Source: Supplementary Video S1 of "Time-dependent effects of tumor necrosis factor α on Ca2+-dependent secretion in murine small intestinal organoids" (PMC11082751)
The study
The authors grow organoids from small intestinal stem cells of young C57BL6/J mice, embedded in Matrigel, and expose them to the proinflammatory cytokine TNFα to study its effects on the intestinal epithelium, using live imaging, calcium imaging, staining and qPCR.

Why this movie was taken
To follow organoid morphology over about a day. Two panels side by side: untreated organoids (left, "Control") and organoids given 100 ng/mL TNFα at the start of recording (right, "+ TNFalpha"). Bright-field, no fluorescent marker; 37°C, 5% CO2. One image every 5 min for about 24 h, made into video at 12 frames per second. The label reads 1 s = 60 min at the start and 1 s = 24 min at the end, so playback speed changes. Forskolin (9 µM), which raises cAMP and stimulates secretion, was added near the end (about 22 h) as a viability control; the changed speed label probably marks this part, but that is not stated. No clock or scale bar is visible in the frames supplied; the last one is a fade-out.

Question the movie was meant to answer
Does the morphology of the organoids change over time with TNFα compared with untreated ones, and how does each group respond to forskolin?

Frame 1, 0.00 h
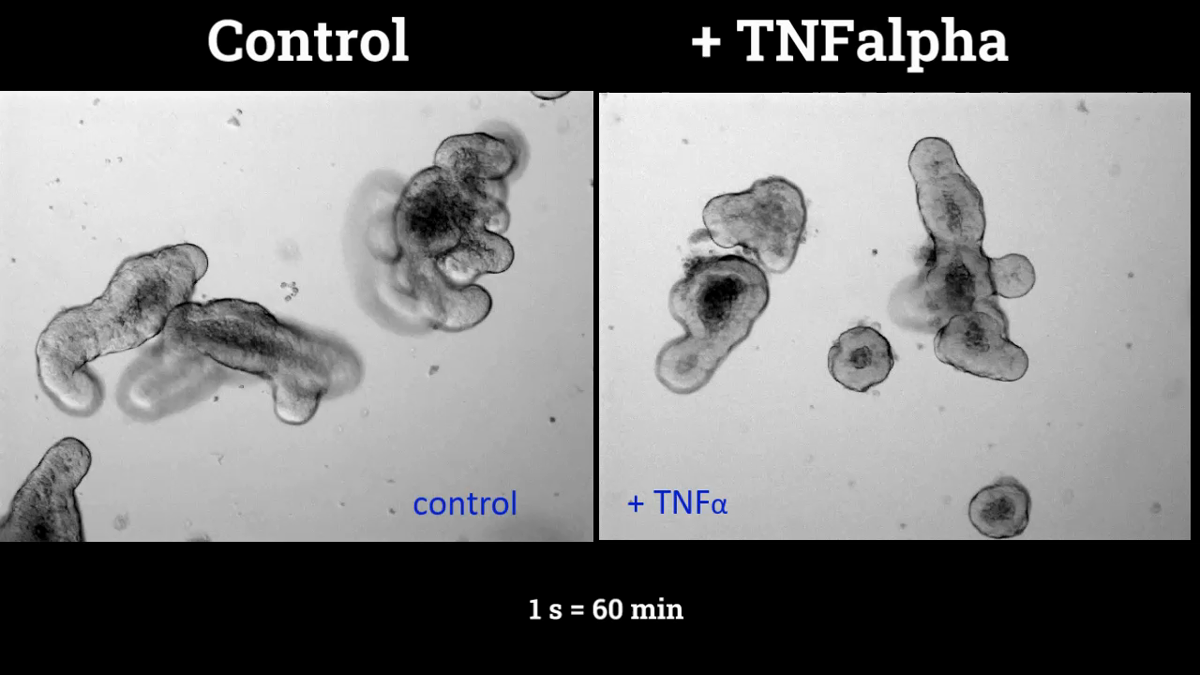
These organoids are miniature gut linings: a single layer of epithelial cells sealed by tight junctions around a closed lumen, apical side inward and basal side against the Matrigel. In such cultures, stem cells and niche-supporting Paneth cells occupy the crypt-like buds. Their dividing progeny move into the villus-like body, differentiate into absorptive and secretory cells, and are finally shed into the lumen, which has no exit.

TNFα in the medium should reach receptors on the outward-facing basal side. From other work, TNFR1 signalling can drive NF-κB inflammatory transcription or caspase-dependent death and shedding, so the test is whether the epithelium keeps its shape and barrier. Forskolin later asks whether living cells can still raise cAMP, secrete chloride and water, largely through CFTR, and swell the lumen.

At this baseline, both groups have intact epithelia with mostly smooth, continuous basal outlines. The controls are large, elongated and multi-budded. The TNFα group mixes lobed or budded organoids with two small, round ones whose thick walls enclose a narrow lumen. Dark luminal cores are probably accumulated shed cells, already present in both groups. Two treated organoids also carry a cap of dark debris on their basal side, one of them where it meets its lobed neighbour, so some material already lay outside the epithelium before TNFα could act. These differences in size, budding and debris reflect starting state, and each organoid is best compared with itself.

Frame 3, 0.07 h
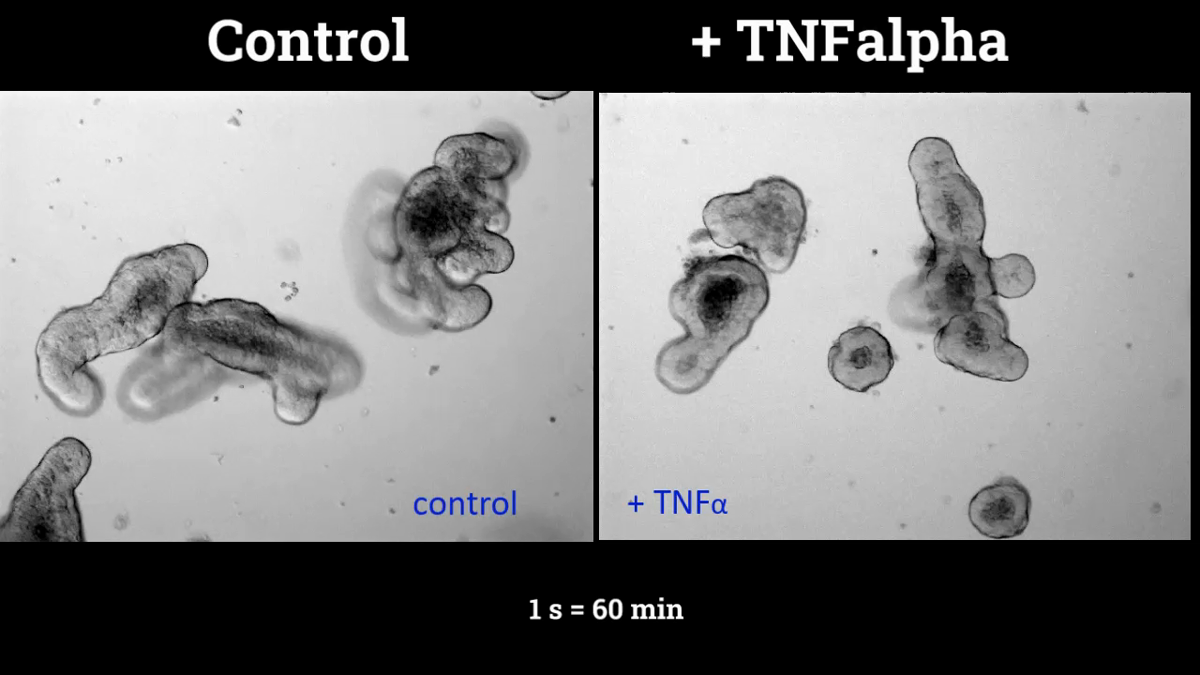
Neither group of organoids has changed here because the same image is still on show in both: one picture is taken every 5 min, and this frame comes before the second one appears. Identical buds, basal outlines and dark luminal cores therefore say nothing yet about whether the epithelium contracts, swells or leaks.

A still epithelium would not in any case mean an unresponsive one. In other cells, TNF receptor complexes assemble and NF-κB signalling begins within minutes, whereas new transcripts, caspase-driven shedding and changes in crypt growth generally take from tens of minutes to many hours. TNFα must also diffuse through the Matrigel before it reaches the basal receptors. Any early signalling would be invisible in unlabelled bright-field.

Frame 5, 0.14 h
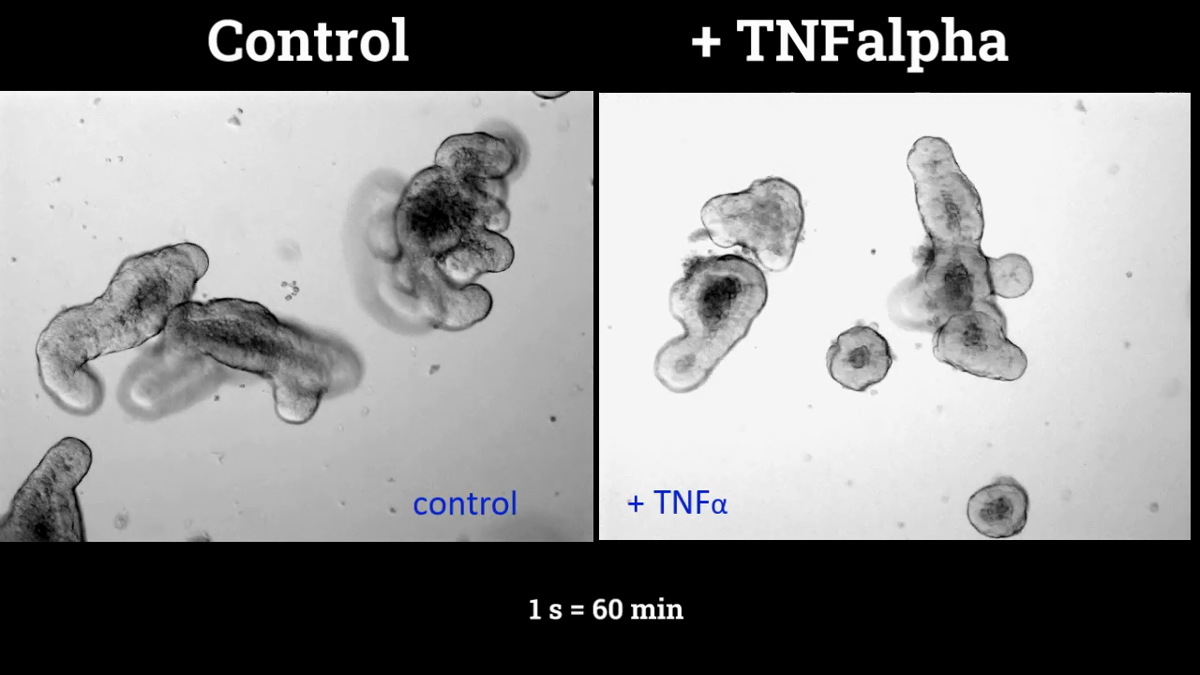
The epithelium in both groups still holds its shape at about eight minutes. In the TNFα group, the buds, the small round organoids and their dark luminal cores keep their form and proportions, and no newly shed cells are evident. The tissue here looks paler, but the empty Matrigel brightens with it, so this is a change in illumination, not thinning of the epithelium or clearing of the lumen. The slight shift shared by these organoids is likewise movement of the whole field, not cell migration.

The lack of swelling or collapse suggests that TNFα triggers no immediate, large fluid secretion or loss of epithelial integrity. That would fit a cytokine acting mainly through slower transcriptional or death pathways, but small changes in ion transport or tight-junction permeability would not show in bright-field, and the cytokine may still be diffusing toward the cells.

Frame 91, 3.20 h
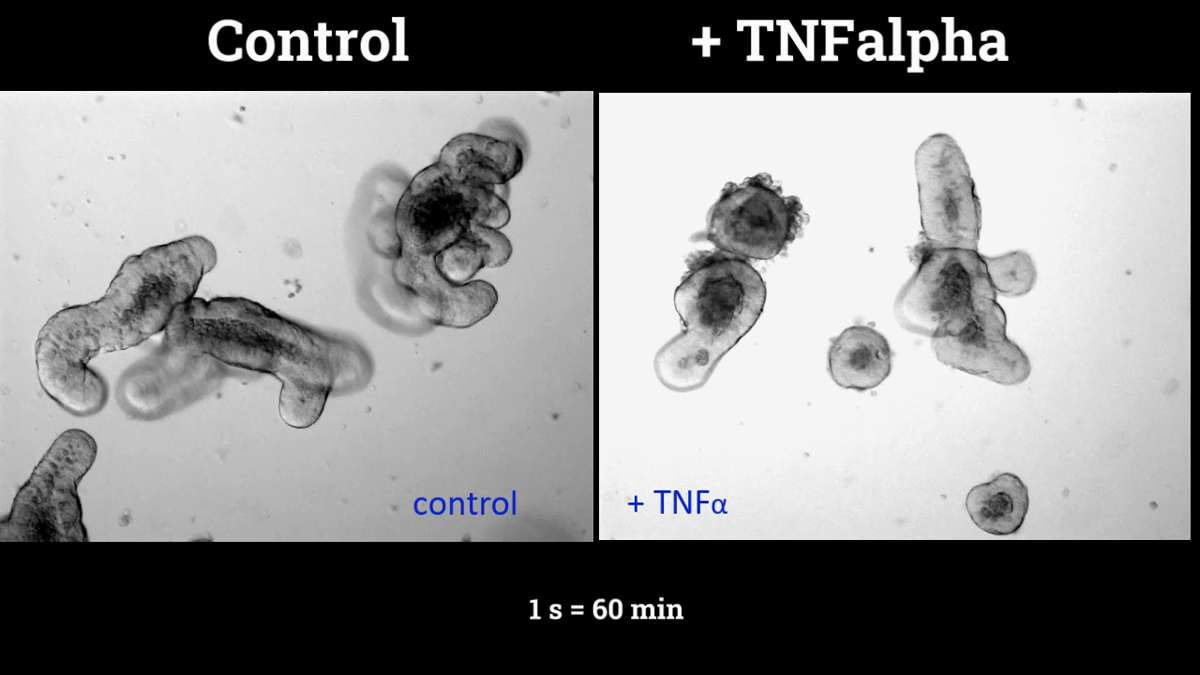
One TNFα-treated organoid is losing cells outward and drawing in. The pale, lobed one pushes out its first rounded cell or bleb on the basal side at about 0.9 h. Blebs multiply from about 1.2 h, its wall darkens from about 1.4 h, and by about 2.6 h it has pulled in its lobes and rounded up. By 3.2 h clusters of rounded bodies crowd its outer surface around a dense core. Cells are probably dying and being extruded outward, instead of only into the lumen, while the remaining sheet contracts and packs together. TNFR1–caspase-8 apoptosis would fit this onset: in cultured mouse enteroids TNF alone can activate executioner caspases (PMC10861516). Bright-field cannot identify the death pathway or show whether the barrier leaks.

Its neighbours keep largely continuous walls. In the adjacent organoid the dark core pales during the first half hour and then darkens again from about 1.2 h; its outline sharpens at the same time, so a focus change may explain the paling. A small body, possibly shed cells, appears at the base of its bud by about 0.6 h and darkens. The tall one loses the waist in its upper arm, probably through local relaxation or slight lumen filling. The middle round one does not grow. The controls stay intact and budded. One affected organoid among several suggests uneven sensitivity to TNFα, though prior fragility remains possible.

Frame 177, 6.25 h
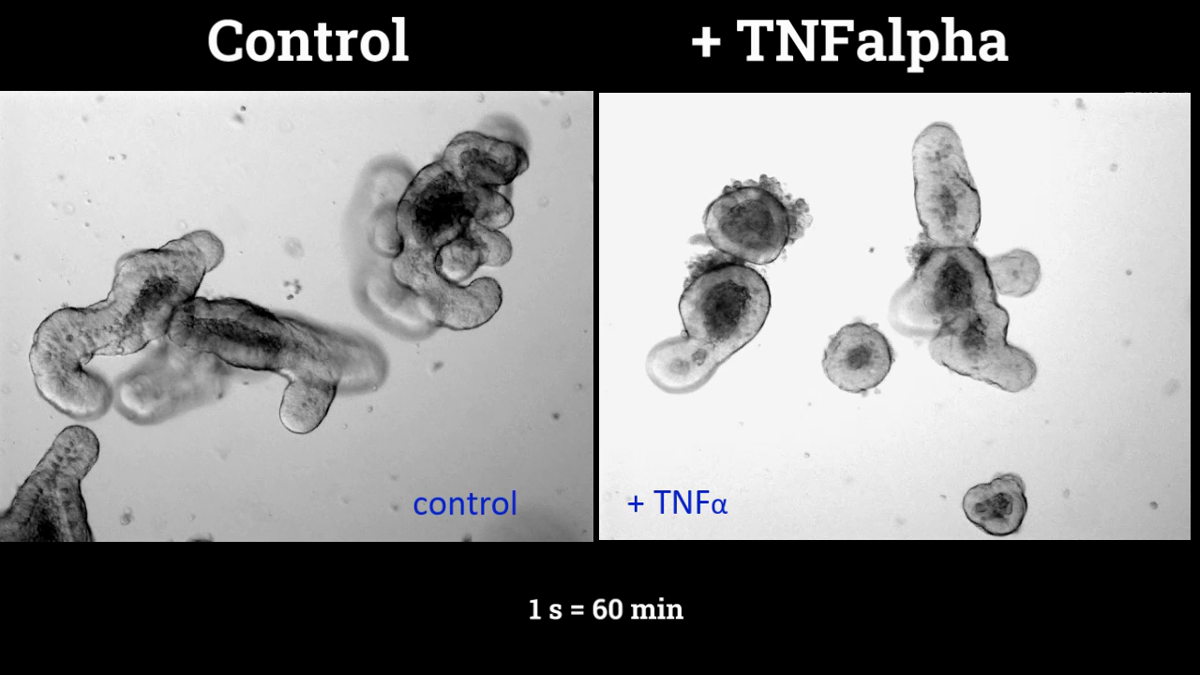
The TNFα-treated organoid that lost cells now holds together. Its attached rounded bodies do not spread further between 3.2 and 6.25 h, while a smoother, paler wall becomes distinct around its dark core. Surviving cells have probably closed ranks around the dead material, as epithelia do after extrusion. This looks like a burst of loss followed by stabilisation, although barrier function remains untested.

The other treated organoids remain intact, and at least one is growing. The middle round one, static for the first 3 h, gains about 5% in diameter with a wall that stays thick, as expected if cells are added to the sheet. The tall one lengthens its upper arm and, from about 4 h, folds in one side, so the earlier loss of its waist was not lasting; growth or local actomyosin tension could explain this. The small lower organoid becomes more lobed, perhaps starting to bud.

The controls slowly extend their buds, consistent with crypt proliferation. So far, TNFα has not stopped growth or shape change or caused general epithelial death.

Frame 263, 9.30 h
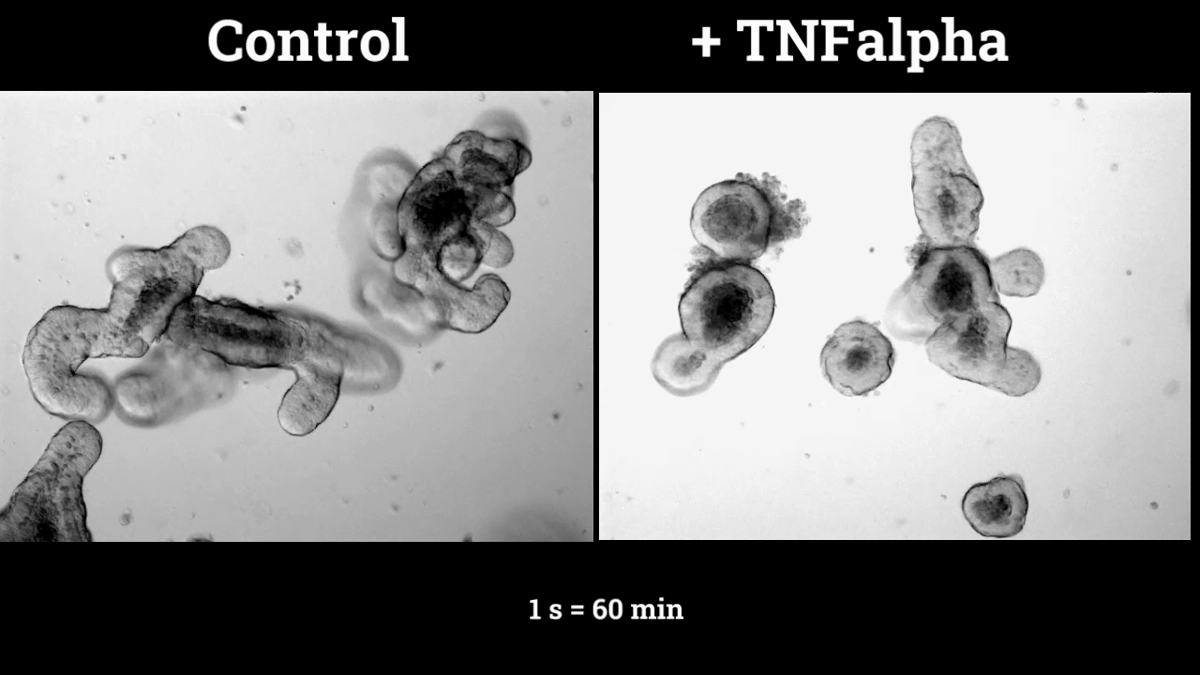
The most damaged TNFα-treated organoid is separating from its dead material. The rounded bodies that ringed it now lie mostly as a loose clump on one side, while the epithelium beside them forms a smooth, paler, thicker wall around its core and shifts slightly away. This supports resealing by surviving cells, probably through actomyosin contraction and cell spreading, though new divisions could also contribute.

Its neighbour stays intact, but its luminal core darkens steeply and its body rounds up, pinching more sharply from the bud. The tall organoid's core darkens too, while the large central control core barely changes in this interval. Continued shedding into the closed lumen would explain the darker cores, although compaction of older debris could too. The middle round organoid gains another 4–5% in diameter, so its epithelium is still growing. It and the tall one's upper arm develop scalloped outlines, suggesting local folding or tension. The lowest organoid becomes rounder again, which weakens my suggestion that it was starting to bud.

Control buds keep extending slowly: one organoid's tip reaches its neighbour's curved arm, and another bulges out a new shoulder beside an existing bud. Neither group swells broadly, so large net fluid secretion is unlikely.

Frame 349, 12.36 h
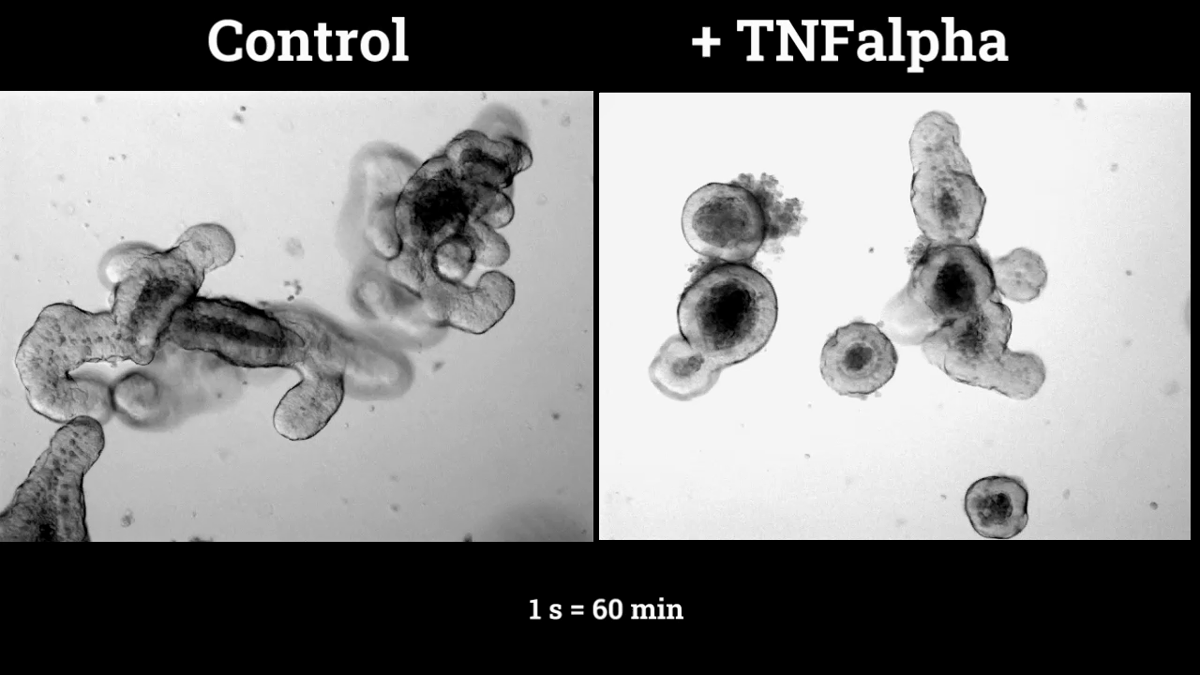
The TNFα-treated epithelia keep growing and enclosing denser cores, with no second burst of outward cell loss. The most damaged organoid keeps a smooth, continuous wall and its clump of dead material barely changes, so its repair appears to be holding. Its neighbour's body becomes nearly spherical and larger while its core darkens further, and its bud tightens into a compact knob with a darker centre. Shedding into the sealed lumen probably continues, although compaction or a thicker optical path through a rounder body could also darken it.

The middle round organoid gains about 3% in diameter and loses its scallops, so that folding was temporary and probably reflected passing tension. The tall one's upper arm lengthens into a slimmer tip set off by a neck from a rounding lower part, as a growing crypt bud would be.

In the controls, buds lengthen slowly and one becomes more bulbous above a narrower neck, as expected of crypt growth with basal constriction at its neck. The large curved arm begins to split into lobes, with a shallow notch between two bulges on its outer side by 12.4 h, possibly new buds. Budding and growth thus continue in both groups, and the different starting maturity prevents a comparison of rates.

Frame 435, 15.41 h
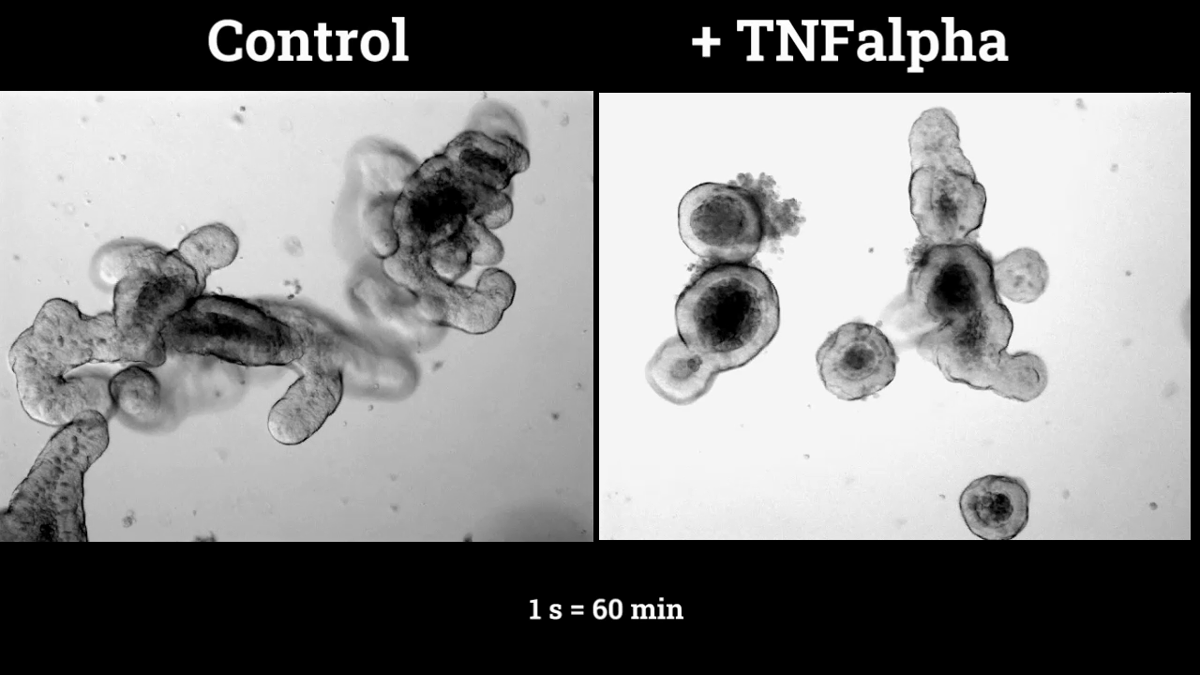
The TNFα-treated epithelium is still growing and actively shaping itself, with no new outward loss of cells. The lower bud of the tall organoid rounds into a knob above a narrowing neck, as crypt buds do when neck cells constrict. The middle round organoid gains about 4% in diameter, and it and the tall one's upper arm become scalloped again. This recurrence suggests repeated shifts in epithelial tension or uneven cell packing, rather than one passing fold.

The most damaged organoid keeps a continuous, pale wall around its core while its dead clump stays put, further support for durable repair. Its neighbour's body enlarges only slightly, and its core is already too dark for further shedding to show.

In the controls, the lobes of the large curved arm deepen and sharpen, favouring new buds or a branching crypt, although local contraction could do the same. The lower bud lengthens slightly. The large central body's core now darkens clearly, so build-up of luminal material is not peculiar to TNFα. Neither group shows lumen swelling.

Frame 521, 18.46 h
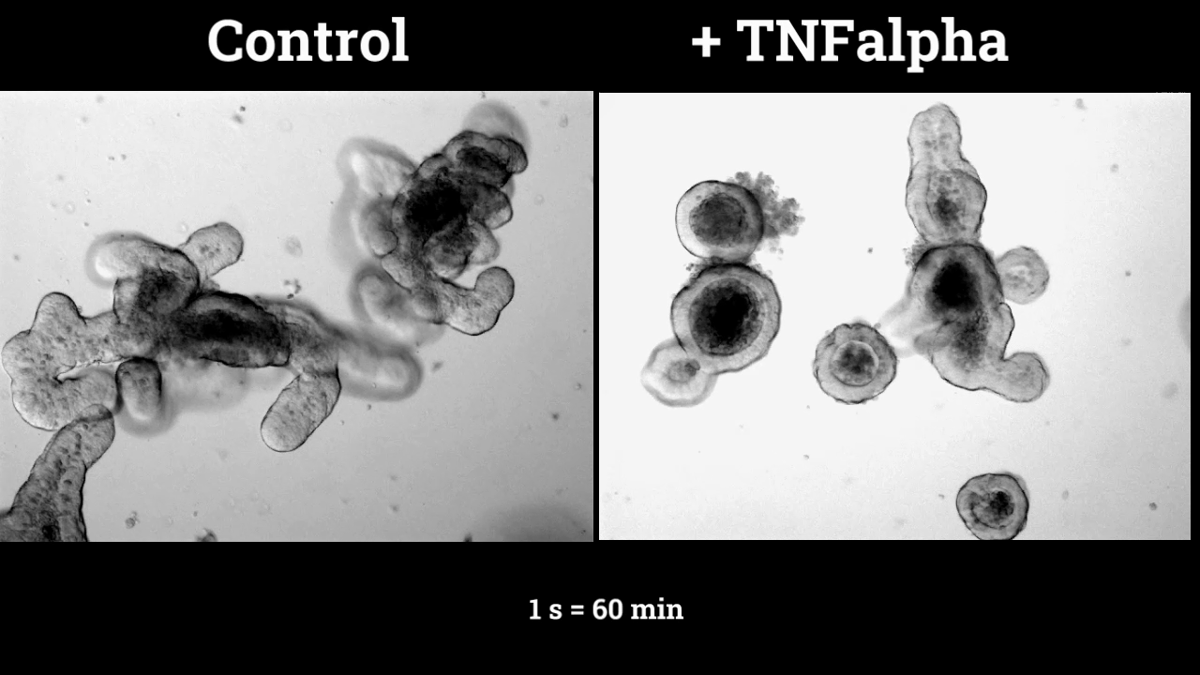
A small TNFα-treated organoid is probably opening its lumen slightly while still growing, by 4–5% in diameter: from about 16.4 h a sharper, rounder inner border forms around its core, and by 18.46 h the core is set off from the epithelial wall. Modest fluid secretion or smoothing of the apical surface could explain this, though a shift in focal plane could also sharpen the border. Its basal outline stays finely scalloped, perhaps as individual cells bulge outward. The tall organoid's upper arm smooths again, further evidence of reversible tension, while its lower bud broadens and loses some of its narrow neck, so that constriction was not lasting.

The most damaged organoid keeps its sealed-looking wall and inert dead clump. Its neighbour's core stays dense, with no new outward cell loss.

Control crypts keep growing: the lower bud lengthens, and the outer arm's lobes persist and extend, favouring new buds or branching over passing contraction. Control cores go on darkening, as in the treated group, so ordinary turnover into a closed lumen probably accounts for much of it. After most of a day of TNFα, the treated epithelia remain intact, growing and mobile, without visible general death.

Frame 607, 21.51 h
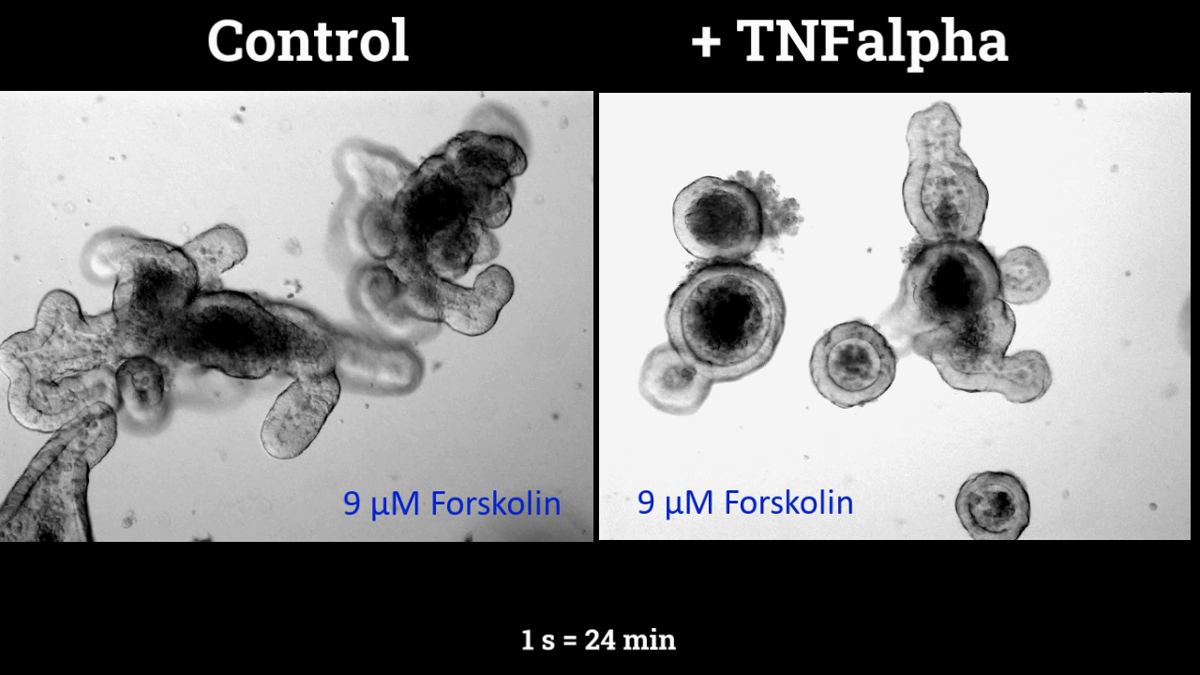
Forskolin is now making living epithelium in both groups secrete fluid into its sealed lumens. The drug label appears at 19.5 h in frame time, which at the displayed 60 min per second is 22 h of TNFα. Little changes at first: inner borders sharpen and outlines start to expand from about 21 h, roughly 40 min after the label at the displayed 24 min per second. In the controls, the lowest arm opens a pale channel between its walls and widens by at least a fifth, the large central body thickens by about a tenth, and the lobed outer arm and small bud reveal lumens. In the TNFα group, the large spherical organoid, the tall one's main body and upper arm, and the small round ones separate wall from core. The spherical one widens by nearly a tenth and the middle round one by about 3%, losing most of its scallops as its wall is probably stretched.

This fits cAMP–PKA opening apical CFTR, with water following chloride. The similar onset in both groups suggests that TNFα has not abolished ion transport or gross barrier function. The most damaged organoid shows no clear lumen opening, so its function remains uncertain.

